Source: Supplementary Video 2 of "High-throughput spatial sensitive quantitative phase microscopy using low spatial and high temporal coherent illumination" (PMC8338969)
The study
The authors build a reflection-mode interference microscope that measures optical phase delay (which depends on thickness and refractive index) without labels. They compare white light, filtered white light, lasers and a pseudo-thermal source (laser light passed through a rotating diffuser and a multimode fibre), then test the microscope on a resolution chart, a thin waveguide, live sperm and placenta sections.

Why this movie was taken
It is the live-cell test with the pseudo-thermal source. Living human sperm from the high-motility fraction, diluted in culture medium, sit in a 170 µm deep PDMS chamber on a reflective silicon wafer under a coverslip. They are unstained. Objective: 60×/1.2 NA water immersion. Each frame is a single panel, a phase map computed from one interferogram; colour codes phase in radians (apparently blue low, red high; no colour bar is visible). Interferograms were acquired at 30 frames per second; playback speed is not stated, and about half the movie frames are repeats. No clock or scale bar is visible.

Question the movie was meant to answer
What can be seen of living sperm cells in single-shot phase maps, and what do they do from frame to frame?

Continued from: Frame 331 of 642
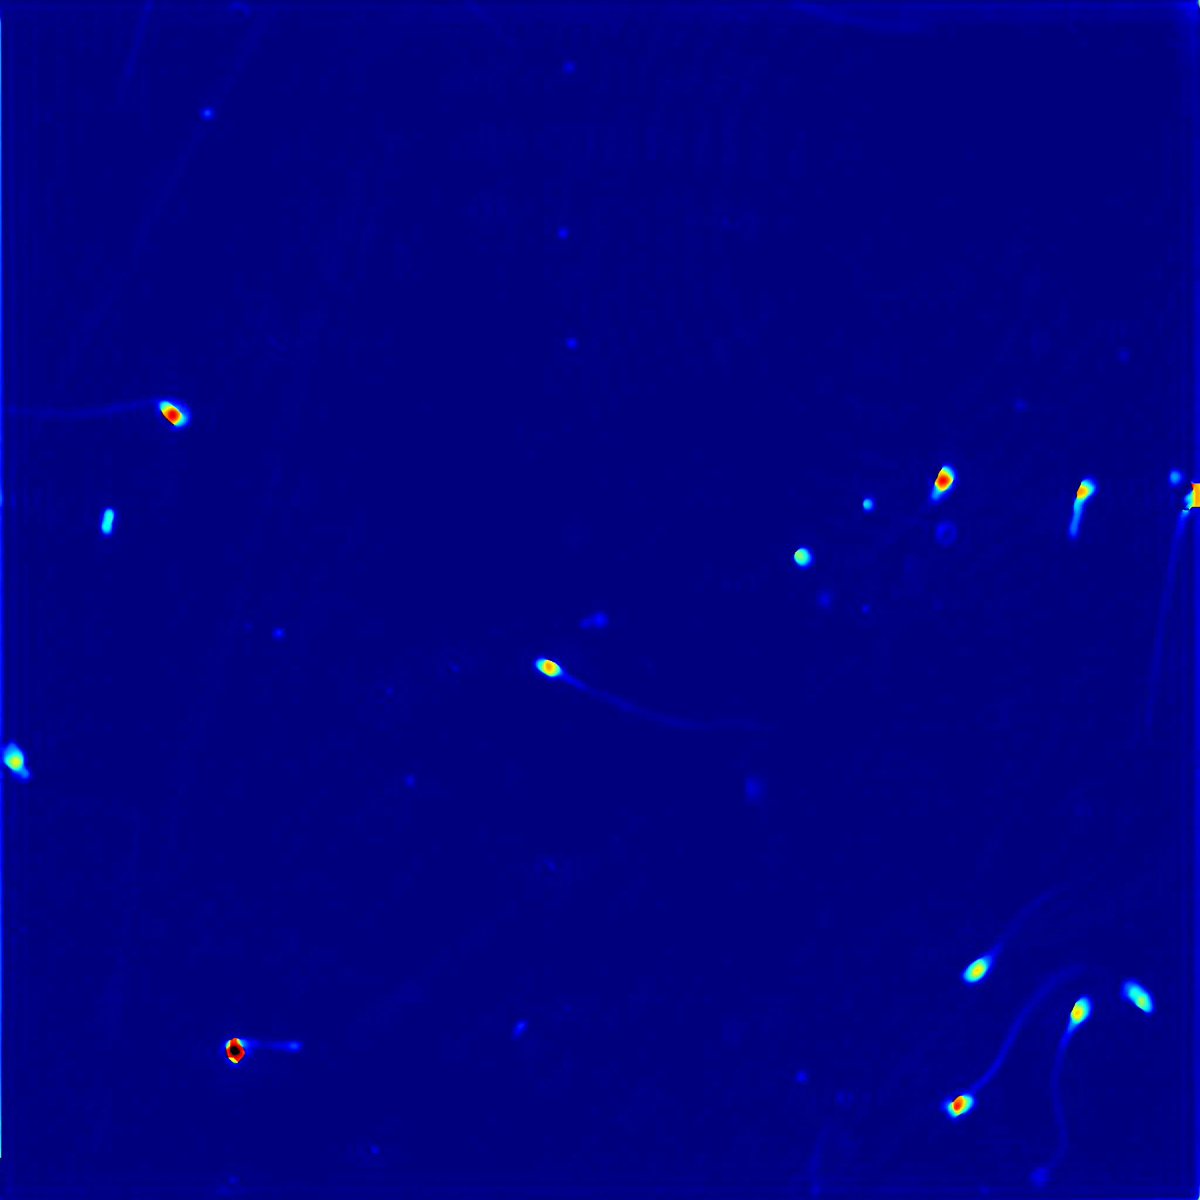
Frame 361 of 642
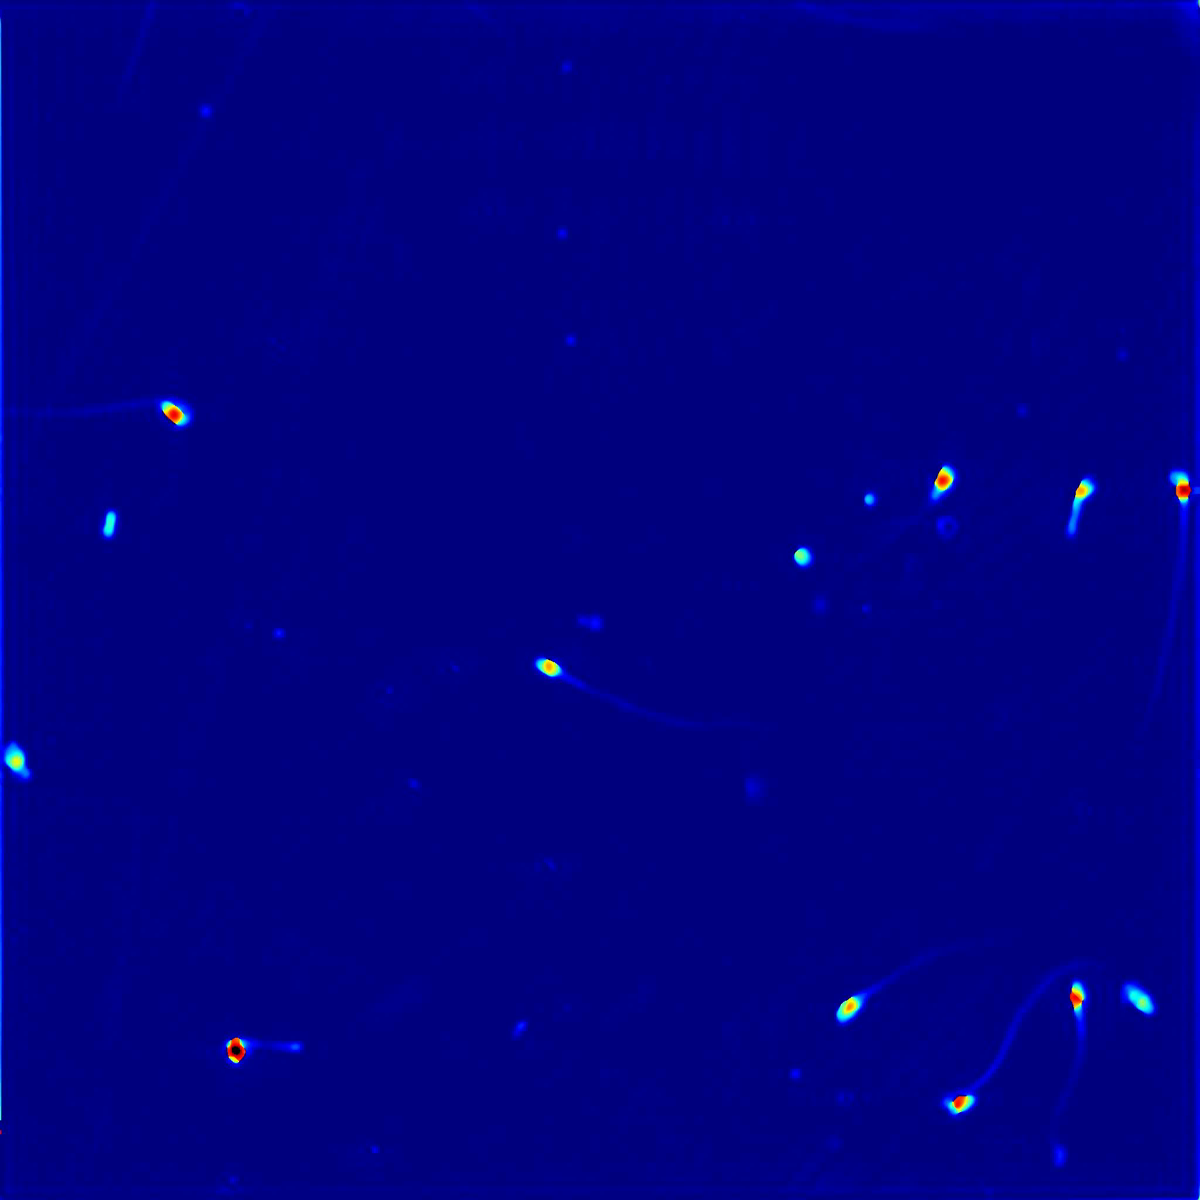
The new swimmer keeps up its efficient run, covering about four head lengths across the lower right while the other two active sperm gain little. Its head swings between lying along its path and tilting toward the lower edge, while its flagellum straightens and then arches again. Alternating, probably dynein-driven bends would give this yaw. The head breaks up several times between intact ovals, consistent with continued rolling.

The right-hand sperm's tail changes its bow, but its head edges only about a third of a head length past the small body, which does not move. Its high-delay head recovers after breaking up, so the nucleus is probably intact. Beating with so little travel strengthens the case for a snag, though surface contact remains possible.

The lower-edge sperm advances only about half a head length as its tail loses its S shape. The dense body shifts with the tail's visible end, so it may be attached debris or a coiled tail tip that adds drag. The neighbour and second long-tailed cell remain still.

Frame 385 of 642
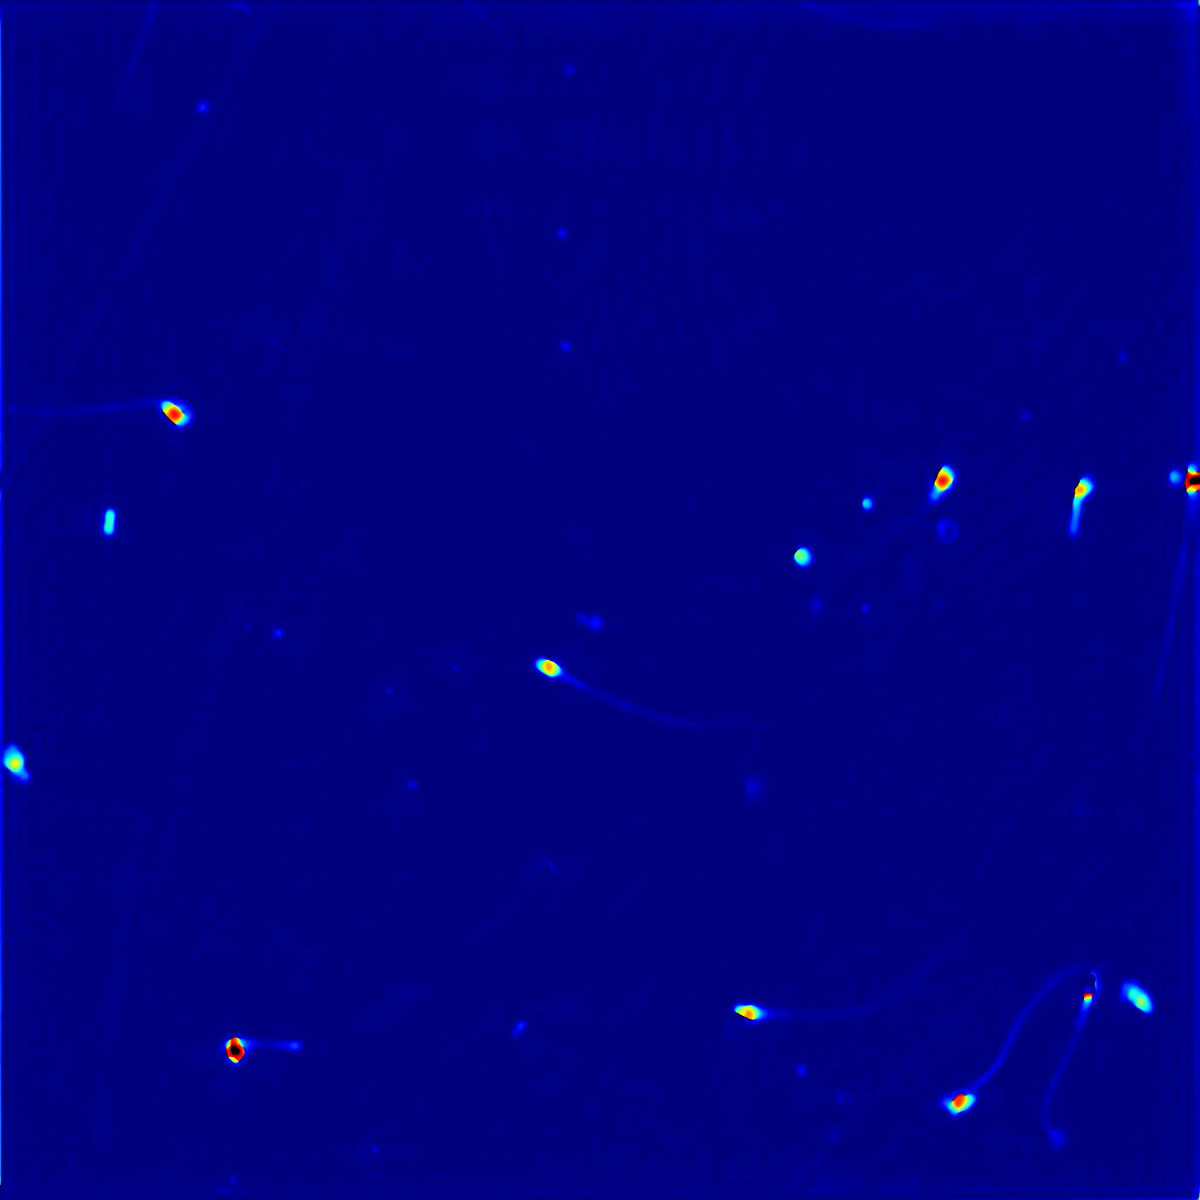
The new swimmer keeps its pace, covering about three head lengths in this shorter interval while its mean course levels out almost parallel to the lower edge. Its head still zigzags, and the flagellum ends straight near the head but curved farther back, as expected if bends travel tailward. The head fragments several times during the run, recovering at once each time.

The right-hand sperm now separates from the small body it had been touching, and its head slips sideways across the image border. That weakens the earlier snag idea: if it was attached, the hold was temporary. Its tail changes curvature, so the axoneme is still active.

The lower-edge sperm tilts its head and gains about half a head length as its tail bows. The dense body again follows the tail end, supporting attachment or a coiled tip. Its head reaches the tip of the neighbour's tail and then fragments; rolling or overlap with that tail could explain this. The neighbour and second long-tailed cell stay still.

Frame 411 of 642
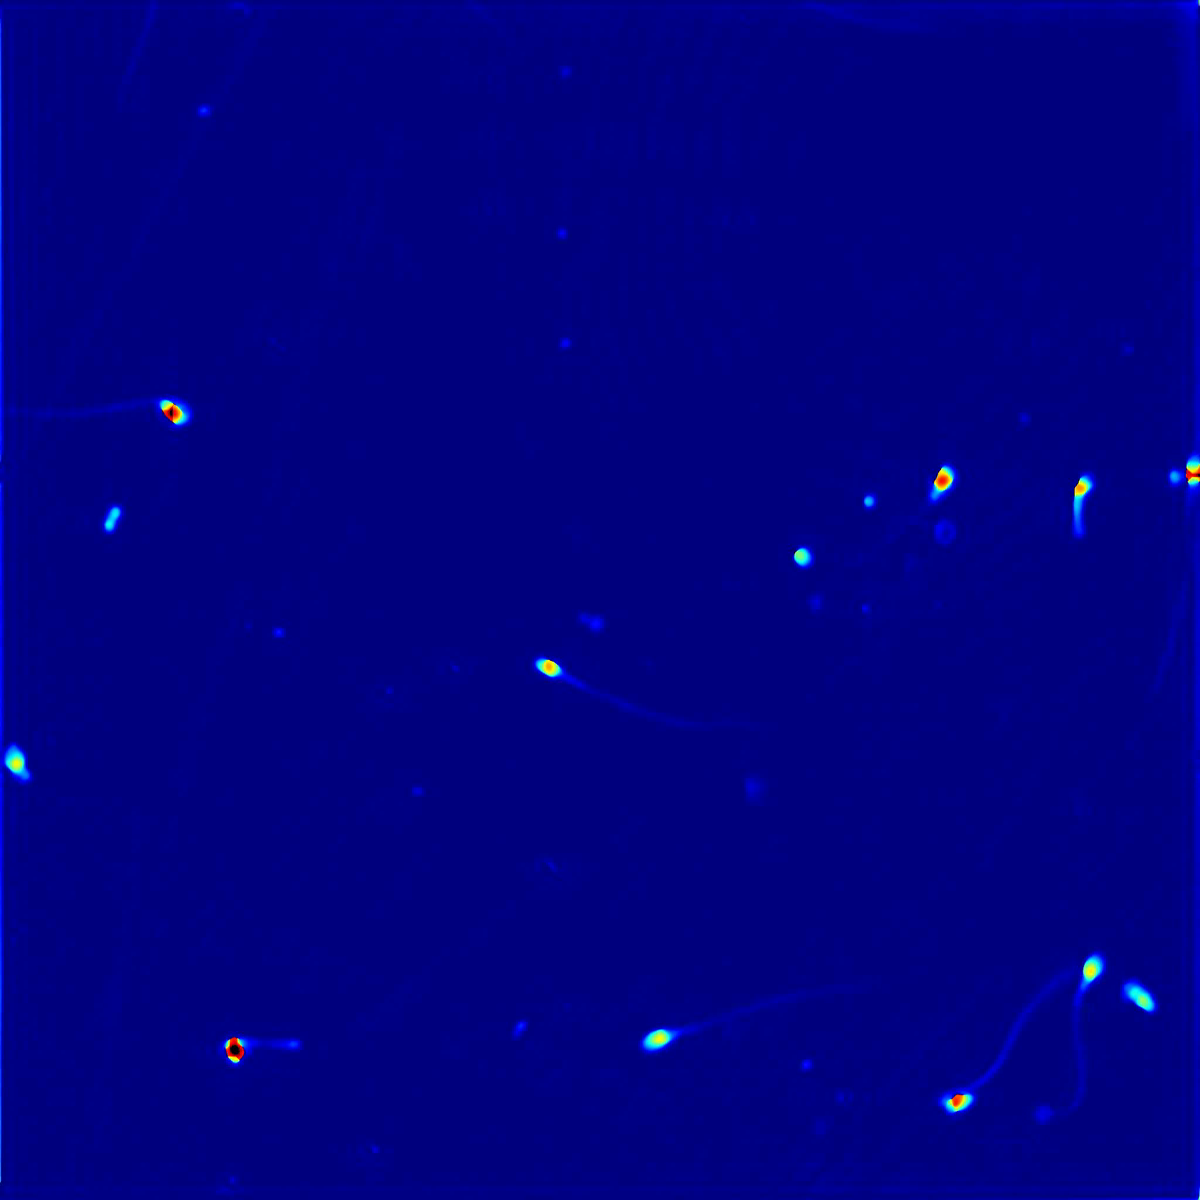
The new swimmer still advances as bends reverse along its flagellum, covering about three head lengths while its course drops slightly toward the lower edge. Progress starts slowly as the tail changes from one curve to its opposite and the head swings aside, then quickens in uneven steps. In the last few exposures the tail stays almost straight and the head stops, so beating seems to be pausing. The head fragments more than once and returns each time, ending broad and lower in delay, consistent with continued rolling.

The lower-edge sperm gains less than one head length, although its tail reverses its bow and the dense body swings with the tail's end, so the axoneme is working without much thrust. Its head stays broken for the first half, then recovers beside the neighbour's tail tip. Overlap alone therefore does not explain the break; a slow roll through edge-on probably contributes.

The right-hand sperm's head slips partly out at the border and returns, with no clear net travel. The neighbour and second long-tailed cell remain still.

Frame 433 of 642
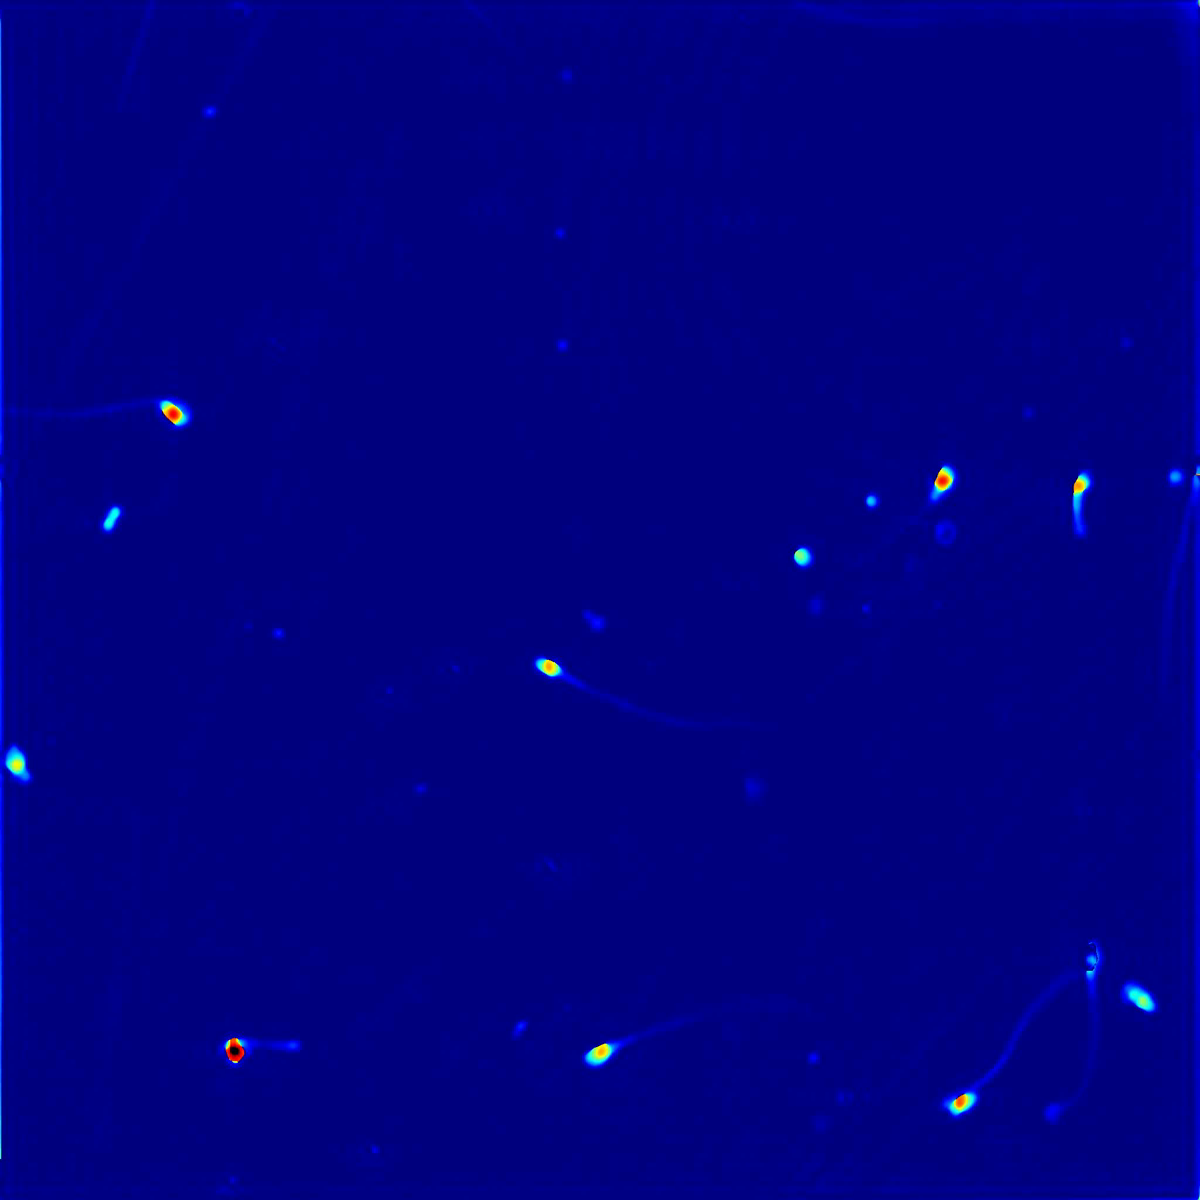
The new swimmer pauses, then resumes beating and rolling, and nets only about two head lengths, less than in earlier intervals even allowing for the shorter span. For about the first three exposures its flagellum stays nearly straight and its head makes almost no progress, extending the stop that closed the last interval to about 0.2 s. The lower-edge sperm's tail keeps bending meanwhile, so the pause is the cell's own. Lack of bending, rather than opposing bends cancelling, therefore best explains the lost thrust; why the axoneme stopped is not visible. The head then slips toward the lower edge and advances steadily as the flagellum passes through a shallow S to an arch. Head delay runs from broad and low, through a break, to narrow and high, then broad again, and a second break follows, as expected if the flat nucleus keeps turning through edge-on.

The right-hand sperm's head moves out of the field, leaving its flagellum trailing across the border, while the small body stays behind. That argues against lasting attachment.

The lower-edge sperm gains less than half a head length. Its tail changes from an S to a simple bow, carrying the dense body with it, and its head narrows before breaking up, again favouring a roll. The neighbour and second long-tailed cell show no beat.

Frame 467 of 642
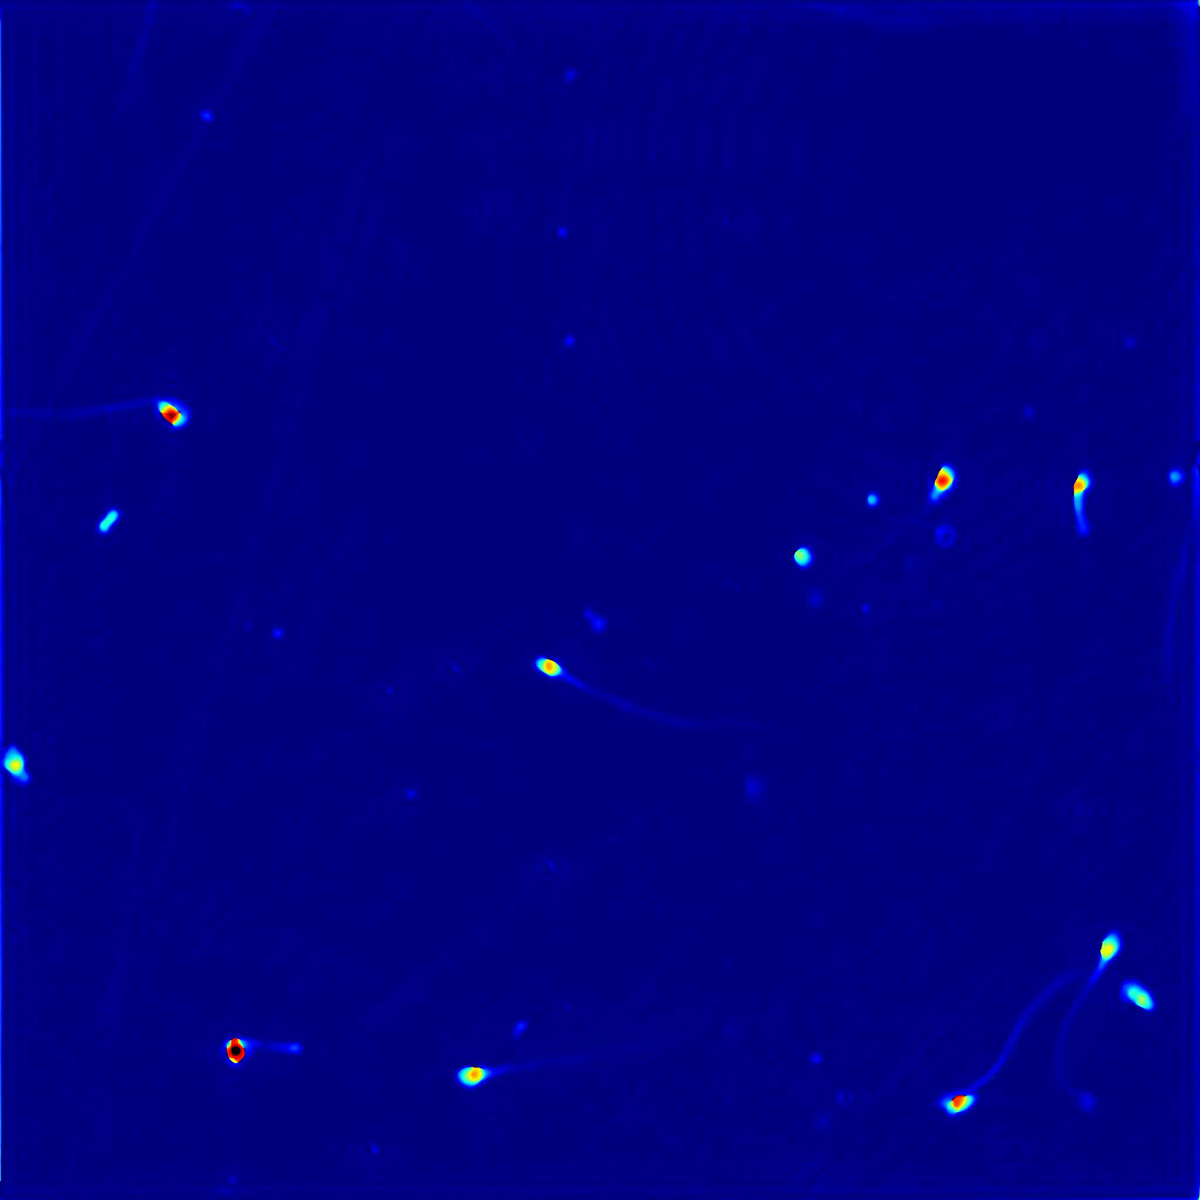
The new swimmer regains its thrust, covering about four head lengths, twice its last run, on a course dropping slightly toward the lower edge. That makes the previous slow stretch look like a passing pause rather than a failing flagellum. Its head first advances steadily as the tail arch straightens and a sharp curve appears farther back, as expected of a bend carried tailward. Late in the interval it slows again for about four exposures while its tail changes little, then moves on, so its beating seems to run in bouts. The head breaks up several times, then broadens and loses delay, as if rolling face-on.

The lower-edge sperm gains less than one head length, yet its head passes the neighbour's tail tip, so that tail was not blocking it for good. Its head goes from broken and narrow to a broad oval, supporting a slow roll, while its tail reverses its bow and swings the dense body across.

The right-hand sperm's head briefly reappears at the border, then leaves again, its tail still trailing. The neighbour and second long-tailed cell show no beat.

